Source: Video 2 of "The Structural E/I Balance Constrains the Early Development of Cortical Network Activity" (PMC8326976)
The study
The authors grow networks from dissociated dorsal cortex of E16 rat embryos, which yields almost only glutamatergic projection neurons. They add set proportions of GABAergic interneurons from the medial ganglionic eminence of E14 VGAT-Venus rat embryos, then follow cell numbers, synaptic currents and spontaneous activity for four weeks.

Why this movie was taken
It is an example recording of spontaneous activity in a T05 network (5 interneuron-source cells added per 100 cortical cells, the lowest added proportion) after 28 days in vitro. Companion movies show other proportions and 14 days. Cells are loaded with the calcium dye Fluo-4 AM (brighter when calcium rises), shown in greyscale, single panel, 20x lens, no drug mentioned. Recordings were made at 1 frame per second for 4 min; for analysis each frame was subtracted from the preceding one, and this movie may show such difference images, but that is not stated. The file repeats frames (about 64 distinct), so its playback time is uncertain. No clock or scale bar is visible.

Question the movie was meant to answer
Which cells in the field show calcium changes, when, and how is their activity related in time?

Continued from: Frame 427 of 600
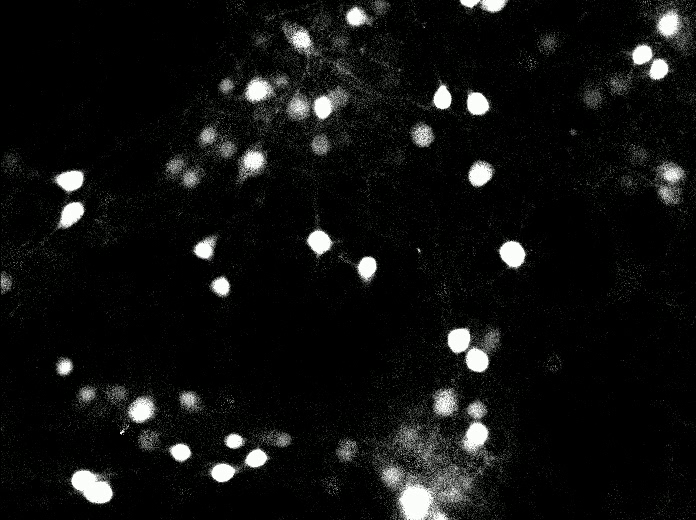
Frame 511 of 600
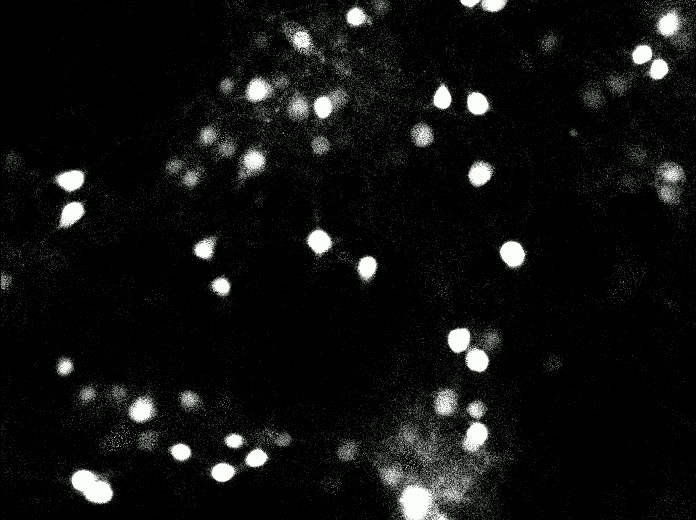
The network fires its seventeenth population burst; the fifteenth and sixteenth came in the interval, with gaps of 14, 10 and 10 distinct images, or seconds. The sixteenth began with dim somata and left a strong soma-only tail, as the fifth did, so it probably started late in its sampling interval. Dendrites of the multipolar cell and its neighbour remain about as faint as in the fourteenth burst, continuing the gradual decline rather than showing a particular calcium stage.

Recruitment is strikingly repeatable. The same neurons saturate and the same ones stay dim, which favours stable differences in focus, dye load or calcium handling over chance dropout. A spot far smaller than a soma, near the upper-right cells, has joined the bursts since the first and is dark between most of them, so it is probably part of a recruited neuron's process.

The possible astrocyte near the lower-left pair regained its usual faint grains only slowly, over some 20 s after its strong rise, which again suggests clearance slower than in the neurons. It has stayed weak through these bursts, so its strong rise is not needed before each one. The rod near the upper pair brightened again, two images after the fifteenth burst.

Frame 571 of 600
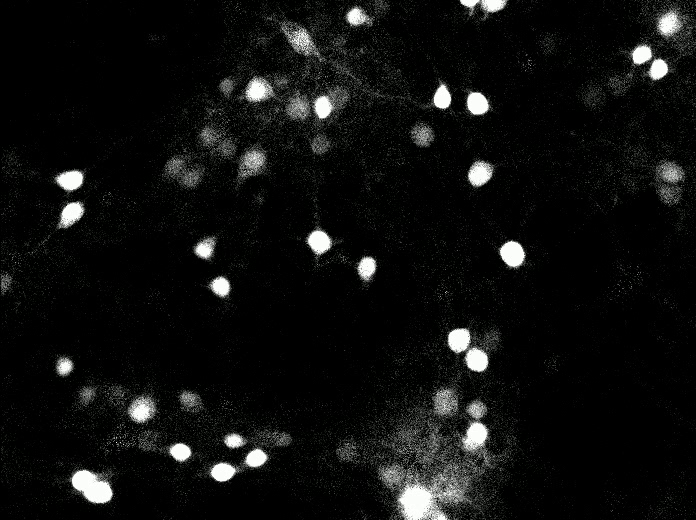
The network fires its nineteenth population burst, now caught earlier in its calcium rise than the seventeenth. The tapered upper neuron shows its whole spindle-shaped body and a long, thin process, where that burst showed mainly a bright round core, and one of the left pair again shows its process. Calcium has therefore probably entered processes and cytoplasm but not yet filled the deep soma and nucleus. Many upper-cluster somata are dimmer, as expected from an earlier stage, though a smaller response is possible.

The eighteenth burst came between, 11 distinct images (about 11 s) after the seventeenth, and this one follows by 13. The faint signal seen together over the somata of the multipolar cell, its neighbour, the stacked pair and several distant neurons, with dark processes, was the eighteenth burst's tail in the very next image. In that image a thin, pointed structure near the upper pair also brightened.

The tiny spot near the upper-right cells is barely detectable now. It was similarly weak in other bursts that left a somatic tail, such as the fifth and sixteenth, so its absence fits an early-caught burst and does not exclude a recruited neuron's process.

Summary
Glutamatergic projection neurons excite one another, so a few chance spikes can recruit the network into a burst. Synaptic depression and potassium currents probably end it, and a few interneurons add inhibition. Fluo-4 reports the resulting calcium; these appear to be difference images, showing rises and hiding decay.

The file holds 240 distinct images, each repeated two or three times, which matches the stated 4 min at one image per second. The network fired 19 bursts, starting at frames 26, 56, 88, 118, 136, 178, 208, 243, 271, 298, 336, 368, 396, 426, 461, 486, 511, 538 and 571. Intervals were 7-17 images, mean 12 (about 12 s), with a coefficient of variation near 0.18. Each burst was a rise lasting one image or two; somatic tails at frames 139, 211 and 301 directly follow bursts. Recruitment stayed widespread throughout, so this sparse interneuron population did not abolish network bursting. Signal in processes and neuropil fell by more than half over the recording; weaker bursts, dye loss and focus cannot be separated.

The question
Largely answered. About 70 neurons, isolated and clustered, show calcium rises together in all 19 bursts, with nearly all of them detected every time, including the multipolar cell, its neighbour and the left pair. Between bursts the neurons are almost silent. Their activity is synchronous within the 1 s sampling interval. A few structures signal outside bursts, notably the patch near the lower-left pair around frames 391-401 and recurring thin structures near the upper pair and below the left pair. Leaders, firing order and cell identity are not resolved. Companion examples burst less often at 14 days with the same interneuron proportion (4 bursts in 4 min) and more often at 28 days with the higher T25 proportion (roughly 50 events, many smaller). These are single fields with different display scaling, so they cannot show what interneurons contribute.

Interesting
1. Calcium seems to rise first in processes and cytoplasm and last deep in the soma, perhaps the nucleus: the burst at frame 136 fills dendrites, and the next image, at 139, shows only rounded somatic spots. Bursts at 396, 486 and 571 repeat this. After bursts, noise grains return over neuropil in about 3 s but over somata in about 5 s, as if processes clear faster. Repeated bursts might thus reach nuclear signalling. Moderately sure; the nuclear envelope itself adds little delay in hippocampal neurons (PMC1950097), and thick somata may simply clear slowly. Test with faster confocal imaging and a nucleus-targeted calcium indicator.

2. The patch near the lower-left pair began rising just before the burst at frame 396, outlasted it, and then recovered over about 20 s. The rod near the upper pair brightened with the same outline at frames 26, 273, 371, 466 and 521, mostly 1-4 s after a burst. These could be astrocytes or their processes, some answering neuronal glutamate. Low to moderate confidence; neurons or a clump are possible. Test with SR101 or later GFAP staining, then TTX, which should spare store release but abolish burst-driven responses, and store depletion.

3. Bursts recruit a stable ensemble at fairly regular but not clocklike intervals. Published disinhibited cultures are more irregular (coefficient of variation about 0.5), and in that model strong excitability makes bursting quasi-periodic (PMC3795681). Recovery may set a minimum wait, with ignition soon after it. Confident about the ensemble and timing, unsure about the mechanism. Test with multielectrode recording, altered release probability, and optogenetic stimulation at set delays after a burst.

